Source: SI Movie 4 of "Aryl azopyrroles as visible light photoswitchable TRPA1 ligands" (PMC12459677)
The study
The authors test aryl azopyrroles, small molecules whose shape can be switched by light, in living zebrafish larvae. They ask whether such a compound, TRPswitch-C, can be used with light to control the ion channel TRPA1, using larval movement as the readout.

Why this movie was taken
It compares two durations of 475 nm (blue) light in the motion assay. Wild-type larvae, 3 days post fertilization, nominally three per well of a 96-well plate, were kept in the dark for 1 h with compound, then filmed on an inverted microscope. Greyscale images; no fluorescent marker is described. Four wells: top row 1% DMSO (control), bottom row 20 µM TRPswitch-C; left column 1 s stimulation, right column 2 s. A blue box in the corner of each well marks when the light is on; the number of pulses in this movie is not stated. Each panel has its own clock, running from 0 to about 20.9 s. Scale bars 1000 µm.

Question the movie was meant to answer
Do the larvae move in relation to the blue light, and does this differ with treatment or stimulation duration?

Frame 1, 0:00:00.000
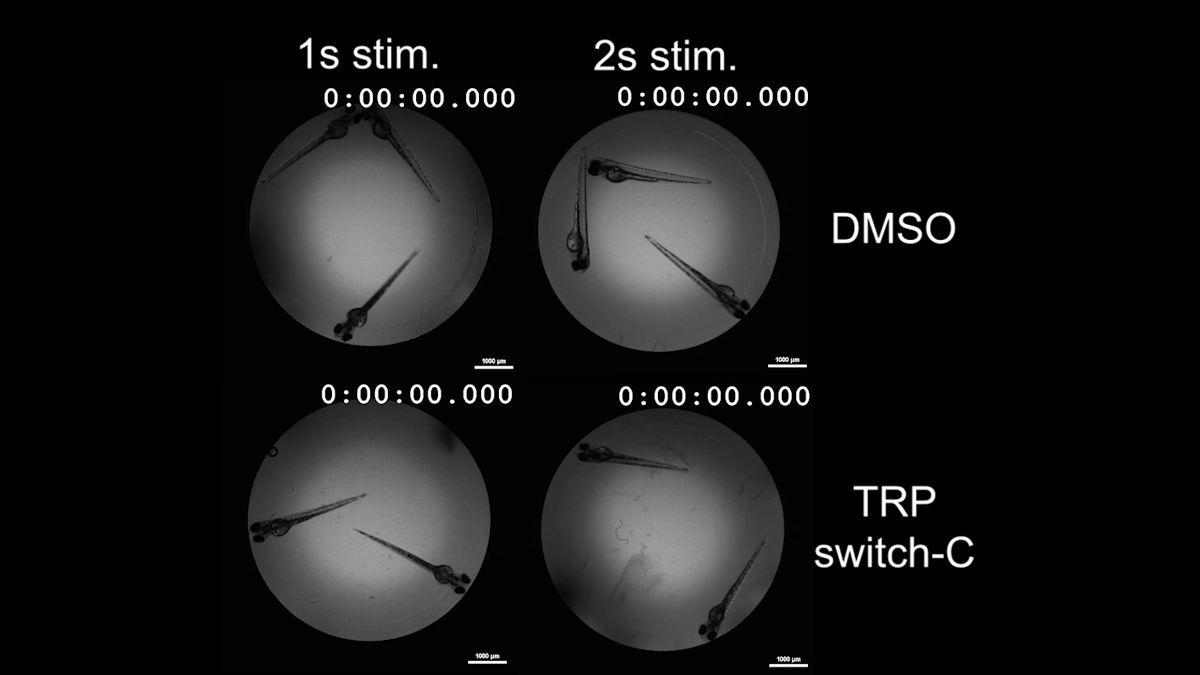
These are 3-day-old zebrafish larvae, whose sensory neurons, hindbrain and spinal circuits, and segmented trunk muscle can already turn a stimulus into tail bends within a fraction of a second. In zebrafish, trpa1b is expressed in trigeminal and Rohon-Beard sensory neurons [PMC5912907], and probably in vagal ones. When an irritant opens this cation channel, sodium and calcium enter, the neuron fires, and brainstem and spinal circuits drive the muscle to contract alternately on the two sides.

The experiment asks whether blue light, by changing the shape of TRPswitch-C, can control that channel. Light-evoked movement would fit channel opening, but larvae also sense light through their eyes and deep-brain photoreceptors, so the DMSO wells are needed to show how they respond to light alone. Movement by itself cannot identify TRPA1.

The clocks read zero and no well shows the light marker, so this is the unstimulated state. Three larvae are in focus in each DMSO well and two in each TRPswitch-C well, where a soft dark shadow against the wall is probably a third larva, end-on or above the focal plane. The sample is small. Those in focus lie with nearly straight trunks and tails, with dark pigmented eyes and yolk still present, and none is caught in a bend. That suits resting larvae with no gross deformity after the dark incubation, although one frame cannot prove stillness.

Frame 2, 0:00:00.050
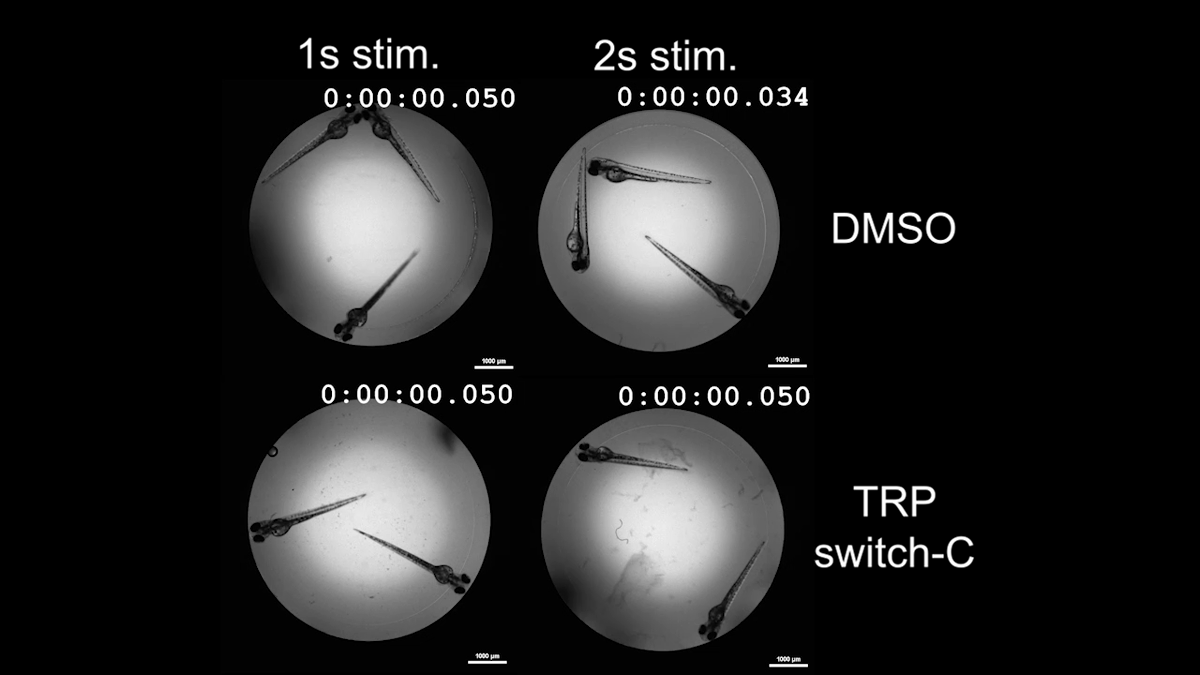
All ten larvae in focus stay at rest, and the two wall shadows that are probably third larvae in the treated wells keep their places: heads, trunks and tail tips hold the same positions in both treatments, so no motor burst has begun. In other zebrafish work, a Mauthner-driven escape bends the body within roughly 5-15 ms of a sudden touch or sound, so 34-50 ms would be long enough to catch one. Responses that start in photoreceptors, or that need a drug to open TRPA1 and bring sensory neurons to threshold, are usually slower, often hundreds of milliseconds. This stillness therefore says little yet about those pathways.

All four wells look brighter, but without the light marker this is probably the transmitted light or camera settling rather than the 475 nm pulse. If the lamp itself did brighten, the larvae's eyes and deep-brain photoreceptors could detect it, in DMSO as well as TRPswitch-C, so any early movement shared by both treatments should not be credited to the compound.

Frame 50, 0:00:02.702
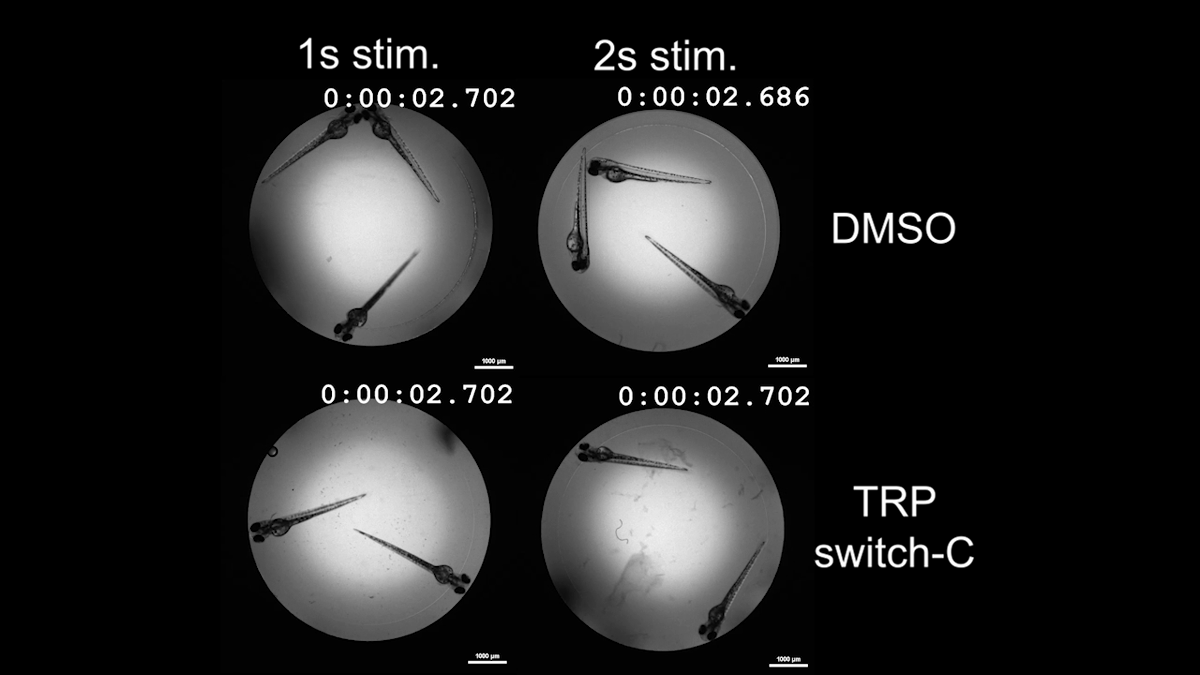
All ten larvae in focus stay at rest through these 2.7 s before any marked blue pulse, holding the same head, trunk and tail positions in DMSO and TRPswitch-C, and the wall shadow in each treated well is unchanged too. At 3 days, zebrafish swim spontaneously only now and then, so this quiet is expected in the controls. A swim bout would have displaced a larva, and a twitch would have blurred or shifted one, yet no such moment appears.

In the treated wells, the stillness shows that the compound is not driving continuous swimming without blue light. The dark-kept form probably opens Trpa1b too little to bring sensory neurons to threshold, but channels desensitized during the hour of exposure, or sedated larvae, would look the same. A response to the pulse would argue against those two.

The early brightening has now persisted long enough for slower visual or deep-brain responses, yet no larva has moved, so it is unlikely to have acted as a startling stimulus.

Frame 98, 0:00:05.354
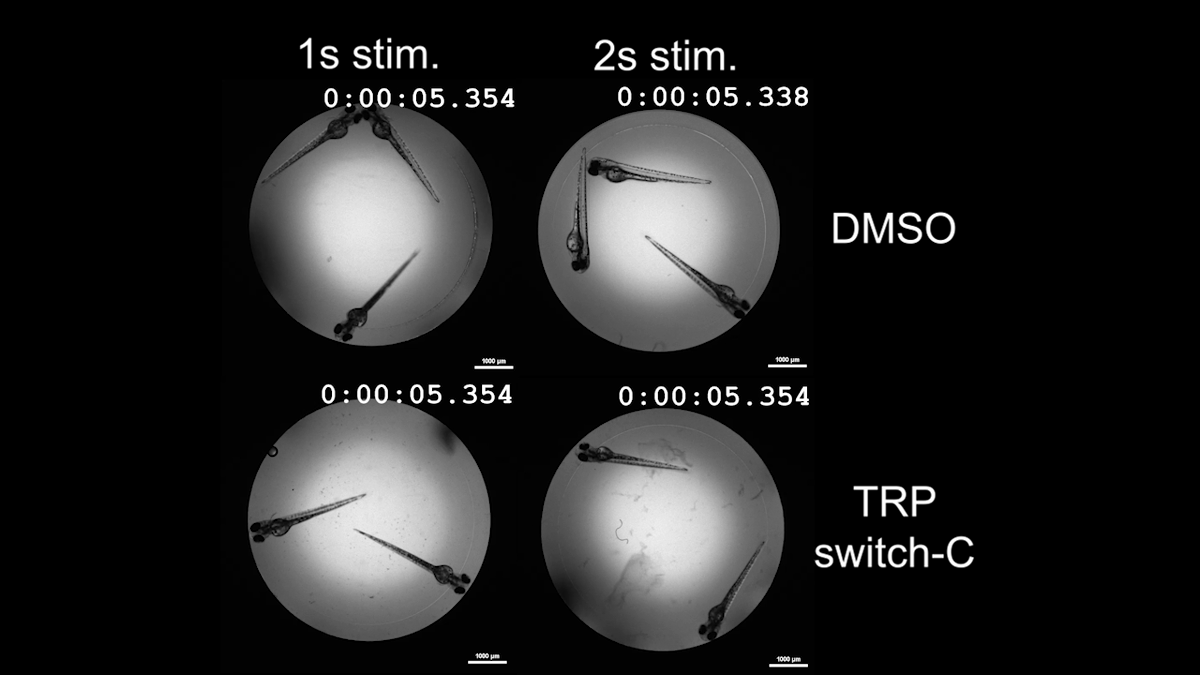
All ten larvae in focus remain at rest through 5.35 s, with no tail bend or displacement in either treatment and still no blue-light marker. This extends the unstimulated baseline, and the treated larvae are no more active than the controls. That again fits too little Trpa1b activity to drive swimming before the pulse, without excluding desensitization or sedation.

Two DMSO larvae in the 2 s well appear to lie on their sides, each showing a side-on head with the yolk to one side of the trunk. At 3 days the swim bladder is usually not yet inflated and balance is immature, so resting on the bottom in this posture is probably normal rather than a sign of harm.

These two lie head to tail, and two controls in the 1 s well lie head to head. If one swims it could touch its neighbour and set off a touch response, so such neighbours may not respond independently.

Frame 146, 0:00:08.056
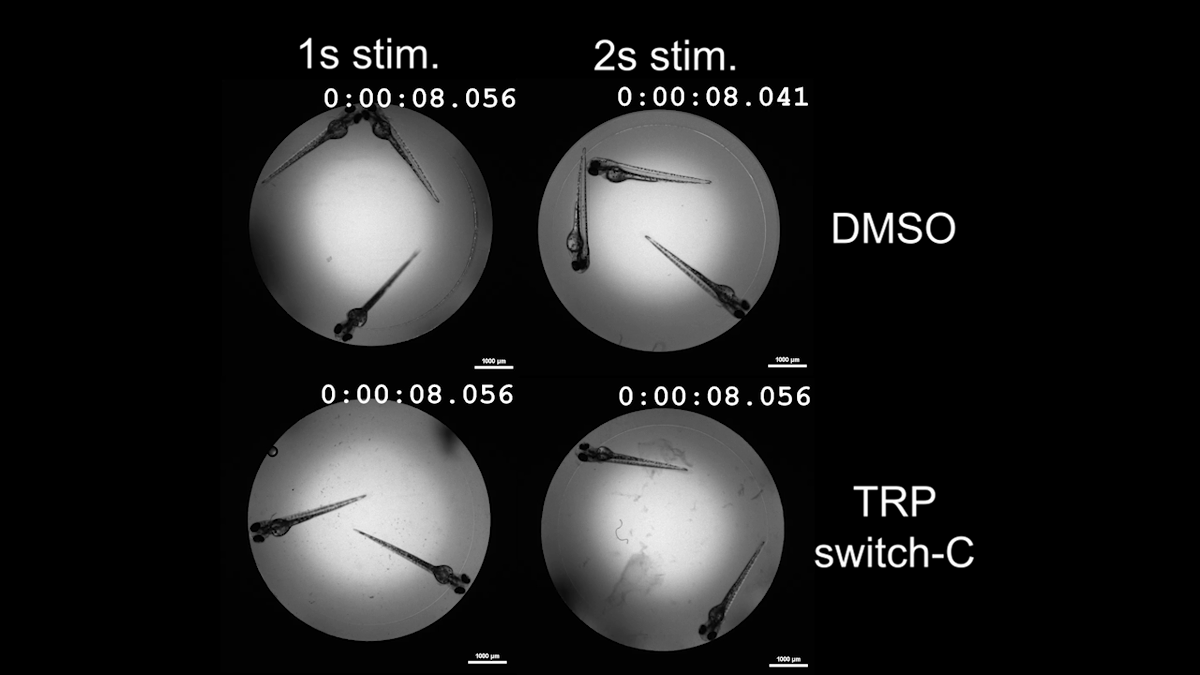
All ten larvae in focus are still at rest at 8.06 s, with the same head, trunk and tail positions in both treatments and no light marker, so nothing has yet tested the compound. The baseline is now long enough that a coordinated swim within a second or two of the pulse would stand out against each larva's own quiet period, although larvae this young can also swim spontaneously.

The stillness adds one point about the drug. The transmitted light used for filming has been on throughout, and if it contains wavelengths that TRPswitch-C absorbs, it could already have switched some molecules. No treated larva has moved, so any such switching has probably not opened enough Trpa1b to make the sensory neurons drive the swimming circuits. Poor drug uptake would look the same, as would the desensitization or sedation raised earlier.

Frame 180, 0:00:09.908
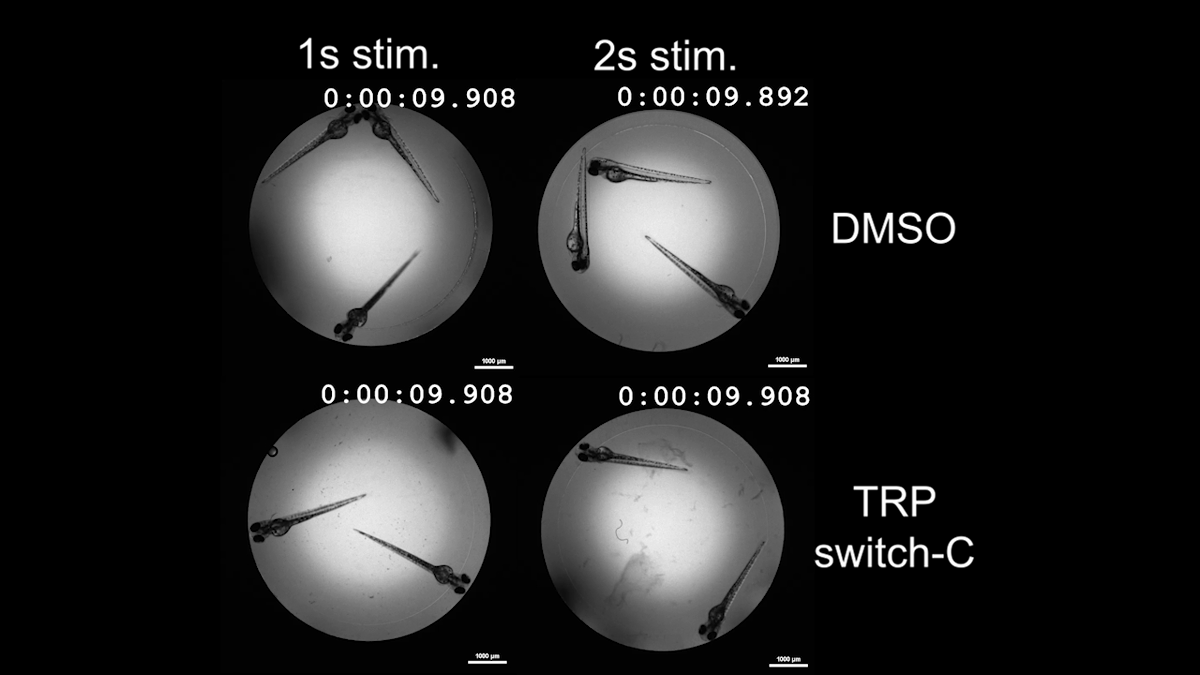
All ten larvae in focus remain at rest through 9.91 s: no trunk bends and no larva leaves its place in either treatment, and the light marker is still absent. The wall shadows that are probably third larvae in the treated wells also hold still. The spinal swimming circuits are therefore not producing any sustained output, and the treated larvae have now matched the controls for almost ten seconds before stimulation.

The closely spaced control larvae also stay quiet, although one head in the 2 s well lies almost against its neighbour's tail. Touch-sensitive trigeminal and Rohon-Beard neurons respond mainly to changes in contact, so steady closeness or light contact is probably not enough to trigger a swim. A sudden movement by one larva could still set off the other. The effect of light on TRPswitch-C remains untested.

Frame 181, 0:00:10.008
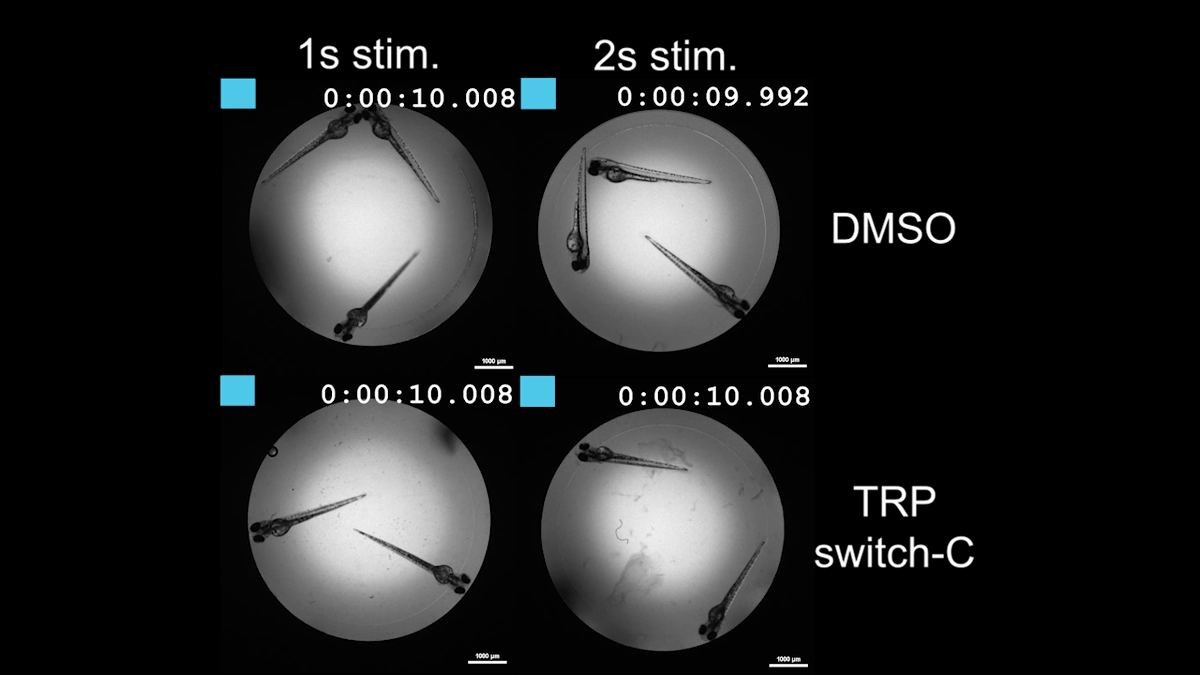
The light stimulus has just begun: the marker is now on in all four wells, yet all ten larvae in focus keep their resting posture, with no tail bend or shift in DMSO or TRPswitch-C. The light came on at some point in the last 0.1 s, so this stillness shows only that no larva is making a visible very fast response. It is not yet a failure to respond.

In treated larvae, the light is probably now changing the shape of TRPswitch-C. A single molecule that absorbs a photon switches within picoseconds, but the switched fraction builds up with light dose. Enough Trpa1b channels must then open to bring sensory neurons to threshold before hindbrain and spinal circuits can bend the tail. In every well, the eyes and deep-brain photoreceptors are probably detecting the light too, a slower route shared with the controls.

The 1 s and 2 s wells have been lit for the same time so far, so duration cannot matter yet. The light itself may differ, however: the background brightens about three times more in the 1 s wells, and another movie of this paper shows what appear to be these same two 1 s recordings labelled 390 nm. That could change both the switching and what the larvae see.

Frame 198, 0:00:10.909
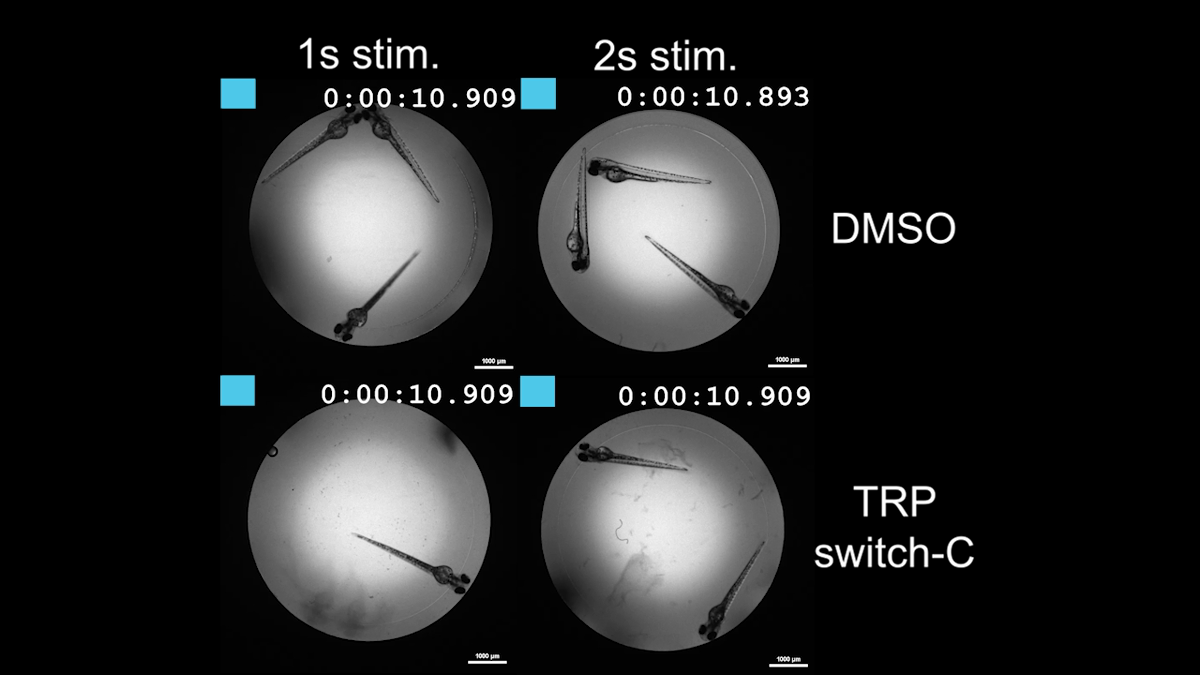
One TRPswitch-C larva in the 1 s well has launched into a swim, the first swimming in any well. Its trunk starts to move at about 10.61 s and is strongly bent by 10.66 s; by 10.71 s it has turned roughly a right angle and travelled about 2 mm along the wall. It then beats its tail nearly in place until, at 10.91 s, only a blurred trace remains, probably because it is swimming fast again.

It started about 0.55-0.7 s after light onset, too late for a direct Mauthner escape to the onset itself. The delay fits light-switched compound gradually opening Trpa1b until sensory neurons recruit hindbrain and spinal circuits. This swimmer was evidently neither sedated nor paralysed.

Light alone is not silent, though. One 1 s DMSO larva flicks its tail by about 0.1 mm at 10.2 s, roughly 0.2-0.3 s after onset, and relaxes within a few tenths of a second. That delay suits a photoreceptor-driven twitch, although it could be chance. It is far smaller than the treated swim, so a visual contribution to that swim cannot be excluded. No control swims.

The swimmer's wellmate shows a slight tail shift from the moment of the launch, probably pushed by water or beginning a weak response. The treated larvae in the 2 s well remain at rest. The light is still on everywhere, so duration cannot explain these differences.

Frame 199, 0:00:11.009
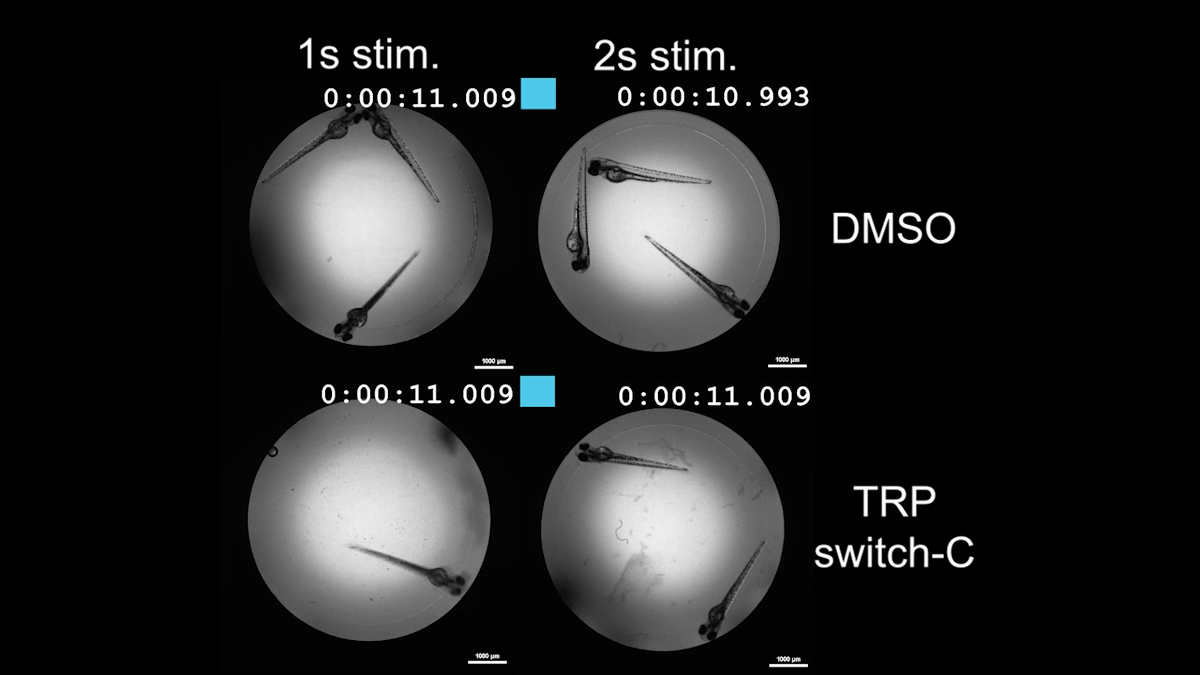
The second TRPswitch-C larva in the 1 s well is now displaced. Over 0.1 s its tail swings about 0.3 mm, its head shifts slightly and its whole body blurs. The first swimmer is visible as a streak along the wall right beside this larva's head, so a push or touch from it is the simplest explanation. Touch and lateral-line neurons, or the larva's own Trpa1b-driven sensory firing, could also have begun to move the trunk muscle. The two are therefore not clearly independent responders. The streak also reaches the wall shadow that is probably the third larva.

The light has just gone off in both 1 s wells but stays on in the 2 s wells, so exposure differs from here. Switched TRPswitch-C could keep Trpa1b active in darkness if it relaxes slowly, which these frames cannot show. All six controls are still over this step, though it is too soon to exclude a visual response to light-off. The treated larvae in the 2 s well are also quiet, so the compound plus about 1 s of light does not reliably evoke swimming, at least with the light these wells receive.

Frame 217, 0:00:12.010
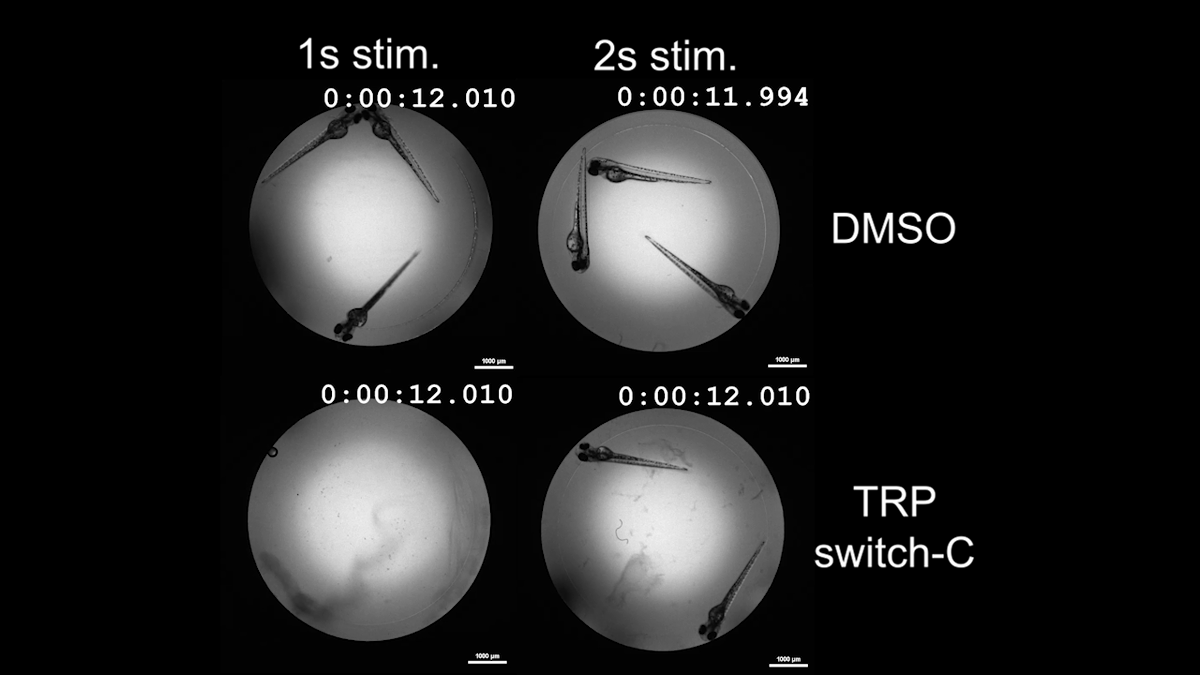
All three TRPswitch-C larvae in the 1 s well become active in the second after their light goes off, so swimming drive outlasts the pulse. The first swimmer meets the third larva, the shadow by the wall, at about 11.06-11.16 s, then crosses the open water and circles the wall. As it comes round toward the second larva, that larva bends its tail at 11.36 s and throws itself into a turn by 11.41 s. Contact or wake is therefore a likely trigger for this launch, perhaps on touch neurons already sensitized by Trpa1b. The third larva changes posture after its own encounter, comes into focus by 11.81 s with little movement, and has left its place by 12.01 s, when only blurred bodies remain.

Only the first swimmer's launch is thus clearly free of contact. Slowly relaxing compound may keep Trpa1b open, or aroused hindbrain circuits may sustain swimming without it.

All six controls stay still over this second. The 1 s controls show no response to light-off, which argues against a simple visual cause. The 2 s light has just ended, and its treated larvae have stayed quiet throughout. Longer light therefore did not guarantee swimming; poor uptake, desensitization, individual variation or a different light could explain that.

